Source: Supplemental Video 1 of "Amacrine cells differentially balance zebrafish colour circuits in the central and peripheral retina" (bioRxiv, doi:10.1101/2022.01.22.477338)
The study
The authors use in vivo two-photon imaging in 6-8 day old zebrafish larvae to ask how inhibition from amacrine cells shapes greyscale and colour signals in bipolar cells, in two eye regions.

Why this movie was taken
It compares bipolar cell synaptic terminals before and after inhibition is blocked by injecting gabazine, TPMPA and strychnine (GABA-A, GABA-C and glycine receptor antagonists) into the eye. Terminals express the calcium sensor SyjGCaMP8m (greyscale; brighter when calcium rises). Four panels: left, central retina; right, peripheral retina; bottom, control; top, after the block. The full-field stimulus is a white light step (3 s on, 3 s off), then a flicker of changing frequency. The movie is a trial average, centred on each pixel's mean brightness just before the step. Scans were taken at 10 frames per second; playback is 4x real time. No clock or scale bar is visible in the frames supplied.

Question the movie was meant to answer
Does the terminals' response to the white stimulus differ with and without inhibition, and between the two eye regions?

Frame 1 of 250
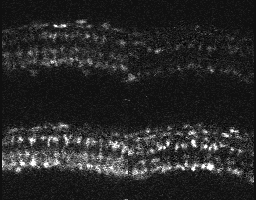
Bipolar cells carry photoreceptor signals into the inner plexiform layer, where their axon terminals release glutamate onto ganglion and amacrine cells. Depolarisation opens voltage-gated calcium channels (mostly L-type in bipolar cells generally) beside ribbon synapses, so SyjGCaMP8m reports the signal that drives release. Each type ends at a set depth, OFF types generally nearer the amacrine somata and ON types nearer the ganglion cells; here the terminals form bright puncta in stacked bands, though one frame cannot show which band is ON or OFF. Amacrine cells inhibit these terminals with GABA and glycine, limiting response size, duration and timing. Blocking their receptors tests how much of the white-light response that feedback shapes, centrally and peripherally.

At this moment calcium signal is patchy and band-specific. Control terminals stand out in both regions, with strong rows in the middle and along one edge of the layer; after block the same layers are dimmer, especially peripherally. This probably reflects calcium held under whatever light precedes the first step, which the centring on each pixel's pre-step mean has not removed. It cannot yet be read as an effect of inhibition on the light response, since no step is identifiable.

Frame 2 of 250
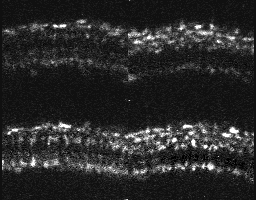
Bipolar cell terminals are responding to a fall in light: calcium rises on one side of the inner plexiform layer and falls on the other, as expected when OFF and ON cells are driven in opposite directions. The side that lights up is probably the OFF sublamina. In the companion colour-step movie of the same fields, the outermost control terminals lose calcium during each light step and regain it in darkness, and zebrafish OFF circuits dominate the strata beside the bipolar and amacrine somata (PMC8669161).

The largest jump is in blocked peripheral retina, where a nearly dark band becomes densely active in one frame (about 0.1 s if frames match scans). So the dimness noted earlier was not a loss of responsiveness. Control terminals just inside the peripheral margin gain about half as much, from a brighter start, though the outermost ones gain as much as after block. Centrally, only a thin marginal row rises, no more after block than in control, and deeper terminals dim in both. The opposition therefore survives the block. Removing inhibition may have enlarged the rise at some peripheral depths, but one transition cannot show that.

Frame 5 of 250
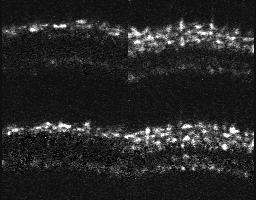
OFF terminals along the margin hold their calcium in the dark while ON terminals farther across the layer shut down over three frames (about 0.3 s if frames match scans). In central control retina, the row just above the farthest one empties within a frame or two; the mid-layer and farthest rows follow, falling to a fifth or a quarter of their level, while the marginal row stays bright. The fall fits hyperpolarisation closing calcium channels, followed by calcium clearance and sensor unbinding. The marginal plateau suggests continued depolarisation and slowly inactivating, probably L-type, channels.

Blocked central far terminals also fade, but proportionally more slowly. The fall therefore does not need amacrine inhibition through the blocked receptors, though inhibition may speed it; blocked peripheral far rows, already dim, barely change yet. Peripherally, a thick multi-row band stays active in both conditions, and control keeps some bright far puncta. Centrally, only a thin marginal strip holds. This regional difference survives the block, so it probably reflects which bipolar types end at each depth.

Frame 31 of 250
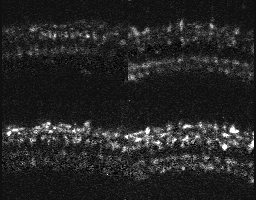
Bipolar terminals are meeting the return of light, about 3 s after it fell (if frames match scans). ON terminals that were nearly silent a frame earlier have begun to rise: mid-layer rows in central retina, far rows in peripheral retina, in control and blocked alike. These are probably not early responders. The change fades gradually across each field, in opposite depth order in the two regions, as it would if the light changed partway through a scan and the two fields were scanned in opposite orientations.

Before this, the two conditions diverged. Control OFF terminals kept nearly all their calcium through the dark step, and central ones even gained some. After block, the same bands fell to about 40% of their peak centrally and 30-50% peripherally. That corrects my plateau idea, which fits control only: sustained OFF calcium needs the blocked inhibition. A likely mechanism is GABAergic crossover inhibition from the ON pathway, on which sustained OFF transmission depends in zebrafish (PMC4848346); calcium-channel inactivation under unchecked drive could contribute.

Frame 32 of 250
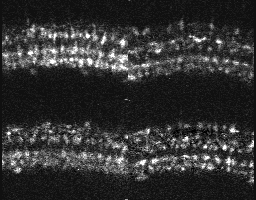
ON bipolar terminals now depolarise fully as the light returns, 30 frames after it fell (3 s if frames match scans). In control, far rows gain calcium as marginal OFF rows lose it, in both regions.

After the block, the regions differ. Central ON terminals jump from background to densely bright in about 0.1 s, and their gain is roughly twice control's at matching depths. This suggests that amacrine feedback normally restrains their onset. Peripherally, the far rows about double between this frame and the last, and their total gain is much the same as control's, so removing inhibition scarcely enlarges this ON response. The blocked rows between the margin and mid-layer do differ: they lit up when light fell and now light up again as it returns, while control terminals at that depth lose calcium. Inhibition may therefore keep ON signals out of OFF terminals there. The blocked central margin also brightens slightly while control's falls. Separate baselines and unknown display scaling limit amplitude comparison between conditions.

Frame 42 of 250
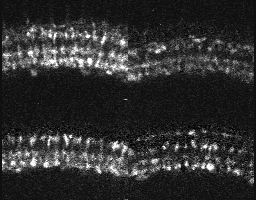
Control ON terminals sort into transient and slowly building responses over the second after light returns. In peripheral retina, the row just above the farthest one loses about 60% of its calcium within 0.4 s (if frames match scans) and then partly recovers, while the farthest row keeps gaining. The outermost OFF terminals empty. Just inside them, calcium collapses into a dark gap within about 0.2 s, then a thin row lights up from about 0.3 s. That row lies deeper than the outermost one, which stays dark, so it is probably delayed activation, perhaps release from amacrine suppression. After block, the peripheral terminals fade gradually and show neither gap nor delayed row, so both probably need inhibition.

In central retina, control mid-layer and farthest rows build over about half a second or more as the OFF margin empties. Blocked ON terminals peak within about 0.4 s and already start to decline, so inhibition seems both to slow the rise and to prolong it. Their margin gains calcium where control's loses it; ON axons crossing this layer could explain part of that.

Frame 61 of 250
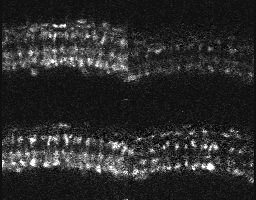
ON bipolar terminals spend most of this interval in the sustained phase, and light has probably just begun to fall again. In control, mid-layer and far terminals hold their calcium for about 2 s (if frames match scans), and the delayed row inside the peripheral margin persists. After block, the same layers sag. Central ON rows keep about 60-80% of their peak, whereas peripheral ones fall further: the row above the farthest keeps about a third and the farthest row about 60%. Both polarities of response therefore decay without inhibition. In zebrafish, inhibition through glycinergic amacrine cells supports the low-frequency gain of ON terminals (PMC4848346), so losing that support is one explanation; unopposed intrinsic adaptation, such as calcium-channel inactivation, is another.

In this frame, marginal OFF terminals brighten in central retina in both conditions, while blocked peripheral ones barely change and control peripheral far rows start to dim. As at frame 31, upper depths change first centrally and deeper ones first peripherally, although the polarity is now opposite. That again fits a light change partway through a scan rather than faster cells.

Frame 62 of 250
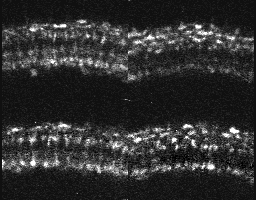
Light falls again and the bipolar terminals reverse polarity outright: OFF terminals switch on and ON terminals begin to shut down, 30 frames after the light returned (3 s if frames match scans). The pattern repeats frame 2.

In blocked periphery, several marginal and upper-layer rows go from near background to densely active within one frame. Just inside the margin, their gain is about twice control's, but the outermost terminals gain at least as much in control. Feedback's restraint on this OFF onset therefore seems to depend on depth, and lower starting calcium enlarges the contrast. The blocked rows between margin and mid-layer, which rose when light returned, rise again now. Control terminals at that depth rise only when light falls, so without inhibition this depth carries both polarities. The central margin brightens only as a thin row in both conditions, so the regional difference persists.

Falling calcium is slower and depth-specific. In control, terminals just above the far row dim first, leaving a dark gap, while the far row itself largely persists. Blocked central far terminals fade only partly, probably because calcium clearance and sensor unbinding lag the closing of calcium channels.

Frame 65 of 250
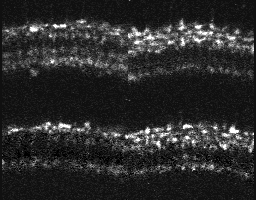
Bipolar terminals of the opposite polarity are now shutting down, most completely in central control retina. There, mid-layer and far terminals dim steadily over three frames (about 0.3 s if frames match scans) to near background, while the margin sharpens and recruits a new cluster after a delay. This closely repeats the first switch, supporting a return to the same light polarity.

Blocked central terminals also fade, but the far band keeps clear calcium where control's is almost gone. My frame 62 explanation, slow calcium clearance and sensor unbinding, cannot alone account for this, since control falls further in the same time. Amacrine cells probably deepen the suppression, perhaps by crossover inhibition from the opposite pathway as in other retinas, although differing baselines could contribute.

Peripherally, the multi-row band strengthens in both conditions and control becomes nearly as dense as blocked, so the earlier contrast was partly one of speed. Control's far row fades only partly.

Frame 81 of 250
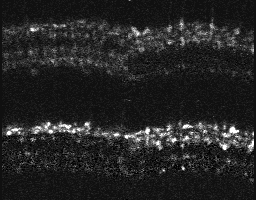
Control bipolar terminals are holding a sustained response to this light polarity, while those without inhibition adapt out of it. Over about 1.6 s (if frames match scans), control peripheral margin and upper layers barely lose calcium, and the central margin even gains puncta, so some terminals are recruited slowly. The blocked peripheral band sinks steadily from dense rows to scattered puncta. The first switch gave the same contrast, and rebounds at switches argue against bleaching. Probably unchecked calcium entry promotes channel inactivation, whereas feedback keeps drive moderate.

Opposite-polarity control terminals shut off almost fully within 0.3 s, including the far row, leaving a few peripheral puncta; my partial fading at frame 65 was just unfinished decline. Blocked central far terminals fade slowly but remain above background, nearly matching their waning margin. Without inhibition, the two polarities are thus poorly separated late in the step. No terminals visibly alternate, so this still looks like a step rather than slow flicker.

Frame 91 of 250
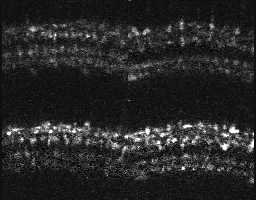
ON bipolar terminals are switching on again, 30 frames after light last fell (3 s if frames match scans). They rise after about 0.8 s in which control OFF margins held their calcium. Blocked peripheral OFF terminals went on losing theirs, by a sixth to two fifths depending on depth, so their adaptation had slowed but not stopped.

Centrally, a mid-layer row just beneath the margin has lit up in both conditions, which supports matching that row by depth between them. Peripherally, two far rows appear. This is the pattern of frame 31, fading across each field in opposite depth order in the two regions, so it most likely records a light change partway through a scan. It cannot show that some bipolar types respond before others.

Marginal OFF terminals have mostly not yet dimmed in control, so both polarities appear together. Part of that overlap comes from the split scan; part is probably real, since calcium entry through opened channels is fast, whereas clearance and sensor unbinding lag. Another light step or the start of slow flicker could drive this.

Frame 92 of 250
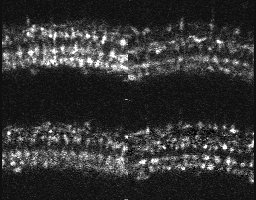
ON bipolar terminals complete the switch that the last frame caught partway, almost repeating the light return 60 frames earlier (6 s if frames match scans). The recurrence shows a reproducible light-driven response. Control OFF margins lose about 40% of their calcium within one frame as ON rows rise.

After the block, central mid-layer and far terminals jump from faint to densely bright in about 0.1 s, and the farthest row gains about twice as much as control's. Both far bands started faint, with blocked terminals no dimmer than control, so a lower starting level alone no longer explains the contrast. This strengthens the case that amacrine feedback restrains the onset of these central terminals, although display scaling may differ between conditions.

Blocked peripheral far rows rise strongly too, but by about as much as control's. The difference there lies between margin and mid-layer, where blocked terminals gain calcium while control OFF terminals at the same depth lose it. Feedback therefore seems mainly to restrain the size of ON onset centrally, and to keep ON signals out of OFF terminals peripherally.

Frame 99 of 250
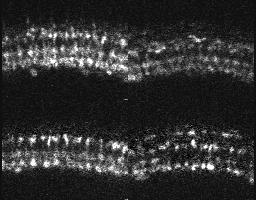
Control peripheral bipolar terminals are sorting into transient and sustained ON responders. Over about 0.3-0.4 s (if frames match scans), the upper of the two far rows loses roughly 70% of its calcium and then starts to recover, while the farthest row keeps gaining and the mid-layer holds. Terminals at different depths therefore probably differ in type, in the inhibition they receive, or in both.

Just inside the margin, control calcium again drops into a dark gap. A few puncta then brighten there two to three frames after the switch and stay bright, as the outermost OFF row fades. This repeats the delayed row seen after the first light return, so it is a reproducible response, perhaps release from amacrine inhibition.

Blocked peripheral terminals again show neither the gap nor this delayed row, only a gradual fade, so both probably need inhibition. Centrally, control loses its OFF margin over about three frames while the mid-layer and farthest rows build; blocked terminals, which jumped at once, already fade slightly. No terminals reverse, so this still resembles a held step.

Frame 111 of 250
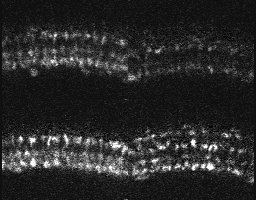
Bipolar terminals without inhibition are adapting out of this light step, while control terminals hold their calcium. In blocked central retina, all ON bands lose calcium, fastest over the first 0.6 s or so (if frames match scans) and then more slowly. The band between the mid-layer and farthest rows fades most, so adaptation probably differs among bipolar types. Blocked peripheral terminals sink to a few mid-layer puncta and a faint far row. The slight central fading at frame 99 was therefore only the start of this decline.

Control central bands barely change, and the peripheral farthest row stays bright. Near the peripheral margin, the delayed puncta join into a fuller row, and a few terminals return in the gap above the farthest row, consistent with suppression relaxing.

This repeats the previous light step. Without feedback, a larger initial calcium load could promote channel inactivation, or the glycinergic support of slow ON signals described in zebrafish (PMC4848346) could be missing. Faster-decaying photoreceptor drive is less likely but not excluded: the authors report that the drugs left cone spectral tuning unchanged, which does not test cone kinetics.

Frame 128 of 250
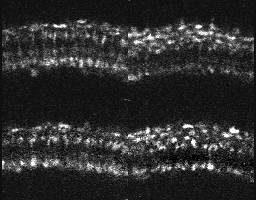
Bipolar terminals have left the 3 s rhythm: after about 1 s of held or slowly fading calcium, they receive two opposite drives within six frames (about 0.6 s if frames match scans). The flicker has probably begun.

From frame 123 to 125 the ON pathway is driven further, so the light has risen above a level that was probably intermediate. Blocked central mid-layer and far bands brighten again, so their adapted terminals were not exhausted, which weakens my channel-inactivation explanation. Control central ON terminals do not gain, and the mid-layer even dips. In control periphery, the transient row above the farthest one reactivates while the margin, including its delayed row, falls below background; after block no such gap forms, supporting inhibition as its source.

Three frames later the light has fallen. OFF margins light up everywhere, about as steeply in control periphery as in blocked. The control transient row drops into a dark gap, yet the farthest rows stay bright in control and in blocked central retina. Those terminals probably respond or clear calcium more slowly, so faster flicker may blur their signal.

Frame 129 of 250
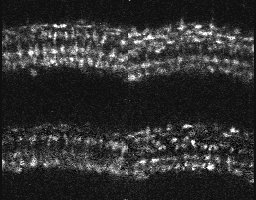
Bipolar terminals reverse again within one frame (about 0.1 s if frames match scans), bringing back the polarity last seen at frame 125. This is far too soon for a 3 s step, so flicker is now very likely.

The terminals quickest to follow sit just above the farthest row. In control periphery, they go from the dark gap to a punctate row; in blocked central retina, they jump from faint to densely bright. These same depths faded most during steps, so they probably belong to transient bipolar types. Blocked periphery also gains far rows, so this recruitment does not need inhibition.

Control margins lose calcium in the same frame, clearly in central retina and patchily in periphery, whereas blocked peripheral margins barely dim. Without inhibition, both polarities are therefore active together, consistent with amacrine feedback speeding shut-off.

Control central's farthest row dims as its neighbours brighten slightly, suggesting that its calcium lags the stimulus, as proposed at frame 128.

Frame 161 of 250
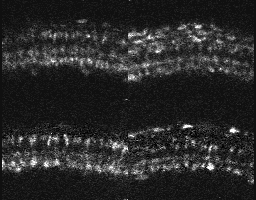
Control bipolar terminals follow the accelerating flicker while blocked ones mostly do not. In control periphery, the OFF margin peaks at intervals that shorten from 0.4 s to 0.2 s over about 1.5 s (if frames match scans), and the row above the farthest alternates against it. After block, most terminals stay high through both phases; the central row above the farthest ripples most clearly. Inhibition therefore seems needed to shut terminals off between flashes. Ten scans per second can show alternation only to about 5 Hz, so its later loss cannot be blamed on the terminals.

Mean calcium also moves oppositely. Control ON terminals are suppressed during flicker: the central row above the farthest falls to about half its pre-flicker level, the mid-layer and peripheral farthest rows by about 30%, though the central farthest row falls less. Blocked ON terminals first rise well above their pre-flicker level, then fade over 2-3 s. Zebrafish ON terminals suppressed by flicker are known, and glycinergic amacrine cells help control this (PMC4848346). Blocked peripheral upper rows stay clearly active. In control periphery the outermost row settles at a middling level, with the gap beneath it.

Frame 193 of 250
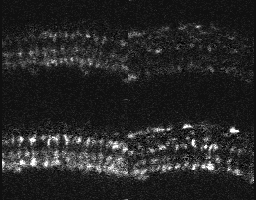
Control ON terminals are recovering from the suppression that came with flicker, probably because the flicker has become too fast to drive it or has ended. Central cells in the band between the mid-layer and farthest rows climb from about half to nearly 90% of their pre-flicker calcium, mostly in the last 1.5 s or so (if frames match scans). Peripheral mid-layer and far puncta strengthen too, while the outermost OFF row persists. Blocked terminals show no such gain, so it probably reflects amacrine suppression relaxing.

Blocked peripheral rows instead fade together over about 3.2 s, fastest just above the farthest row and slowest at the margin, leaving isolated puncta. Blocked central terminals fade less, keeping a faint mid-layer row and clearer far bands.

The pattern now resembles frame 1, with bright control rows and dim blocked periphery. The bright control rows are ON terminals that were nearly empty in the dark steps, so their brightness is a sustained response to the mean light rather than a light-independent baseline. Without inhibition, the same terminals respond to steady light but do not keep as much calcium.

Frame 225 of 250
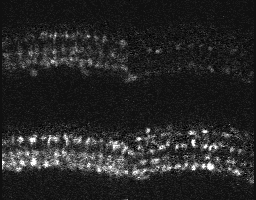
Most bipolar terminals hold near their steady-light pattern, while the control peripheral margin makes one abrupt change. There, the outermost OFF terminals lose calcium slowly for nearly 3 s (if frames match scans). Then, in a single frame about 0.3 s ago, they and the terminals just inside them drop together; within two to three frames separate puncta brighten inside while the outermost row stays low. This is the sequence of gap and delayed row seen at each earlier light increase. A sudden light change, probably the end of the flicker, would explain it, putting the flicker at about 10 s in all. The mid-layer and farthest rows barely respond, so the change engages few types strongly.

Blocked peripheral terminals keep fading: the margin is nearly gone, leaving a few mid-layer and far puncta, with no inner row replacing it. That again suggests the inner row needs inhibition, probably through release from amacrine suppression. Central terminals change little in either condition, and blocked ones keep modest calcium. The remaining control/block difference is mainly in how well ON terminals sustain calcium under steady light.

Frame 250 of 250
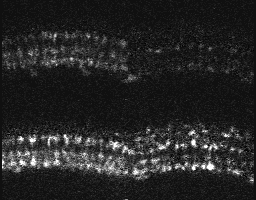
Bipolar terminals are now near a steady state in both conditions. Over about 2.5 s (if frames match scans) no layer switches polarity, which fits constant light after the flicker. Only the control peripheral margin keeps relaxing: some puncta that lit just inside it at frame 225 dim slowly, while faint calcium returns among the outermost terminals. That supports a brief release from suppression that fades as the circuit rebalances, though intrinsic adaptation would look similar.

Control mid-layer and farthest terminals stay bright, at about the level they held before the flicker. They lost nearly all of this calcium when light fell, so it is a sustained ON response to the background light, which in bipolar cells generally supports continuous glutamate release. Blocked terminals remain dim, least so centrally, although the same ones reached high calcium just after each light increase: they respond but do not hold. The match to frame 1 shows that each condition returns to this state between trials. Inhibition therefore appears in what is sustained as well as in the changes: larger central ON jumps after block, decay during steps, slower shut-off of some terminals, poor flicker following, and loss of the peripheral margin's dark gap and delayed row.

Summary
Photoreceptor-driven voltage changes open or close calcium channels in bipolar cell terminals, setting glutamate release, while amacrine cells inhibit those terminals. Times assume one frame per 0.1 s scan. Light fell at about 0.1 and 6.1 s (frames 2, 62) and rose at about 3.1 and 9.1 s (frames 32, 92). The polarity comes from the companion colour-step movie of the same fields, in which the outermost control terminals dim in light and recover in darkness. OFF terminals form a thin marginal row centrally and a multi-row band peripherally; ON terminals fill the mid-layer and far rows. Partial changes at frames 31, 61 and 91 probably reflect light changing mid-scan, not early responders. Flicker ran from about frame 123 to 222 (about 10 s); control terminals visibly followed it to about 5 Hz, the scan limit. Control terminals held calcium through steps; blocked ones decayed within 1-3 s. Frames 1 and 250 match and show the sustained response to steady light.

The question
Yes, for this example: the response differs with and without inhibition, and the difference depends on region. After block, central ON terminals jump about twice as far in the first frame (frames 32, 92), whereas peripheral far ON rows jump about as much as control's. Just inside the peripheral margin, OFF gains are about twice control's at light fall (frames 2, 62). Both polarities then decay, while control holds. In blocked periphery, 14 of 37 puncta between margin and mid-layer rise both when light rises and when it falls, against none of 35 in control, so inhibition helps separate ON from OFF there; overlapping terminals could account for some. Central far terminals shut off less completely (frames 65, 81), and flicker is followed poorly. Depth layout and basic opposition survive block. Lower starting calcium, unknown display scaling and the single field per region limit quantification and generalisation.

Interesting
1. In control peripheral retina, each light increase drives the OFF margin into a dark gap, then puncta just inside it light up two to three frames later (frames 33-36, 93-96, 222-225). Neither appears after block. This could be release from amacrine suppression, perhaps by serial inhibition. Moderate confidence. Test: block each receptor separately and image amacrine calcium or terminal GABA at that depth.

2. Control ON terminals are suppressed by flicker, most in the central row above the farthest (to about half), and recover as frequency rises or flicker ends; after block the same rows rise at flicker onset, then fade. This resembles the contrast-suppressed ON terminals described in zebrafish, which depend on amacrine inhibition (PMC4848346). Moderate confidence. Test: hold frequency fixed, scan faster, and apply strychnine or gabazine alone.

3. Blocked terminals do not sustain calcium, although losing inhibition might be expected to raise it. For OFF terminals this fits the loss of GABAergic crossover inhibition (PMC4848346); channel inactivation, injection or display scaling could contribute. The authors report unchanged cone spectral tuning, which argues against, but does not exclude, an outer-retinal cause. Moderate confidence that the decay is real, low for its mechanism. Test: vehicle injections, washout, ratiometric calcium, and cone kinetics under the drugs.

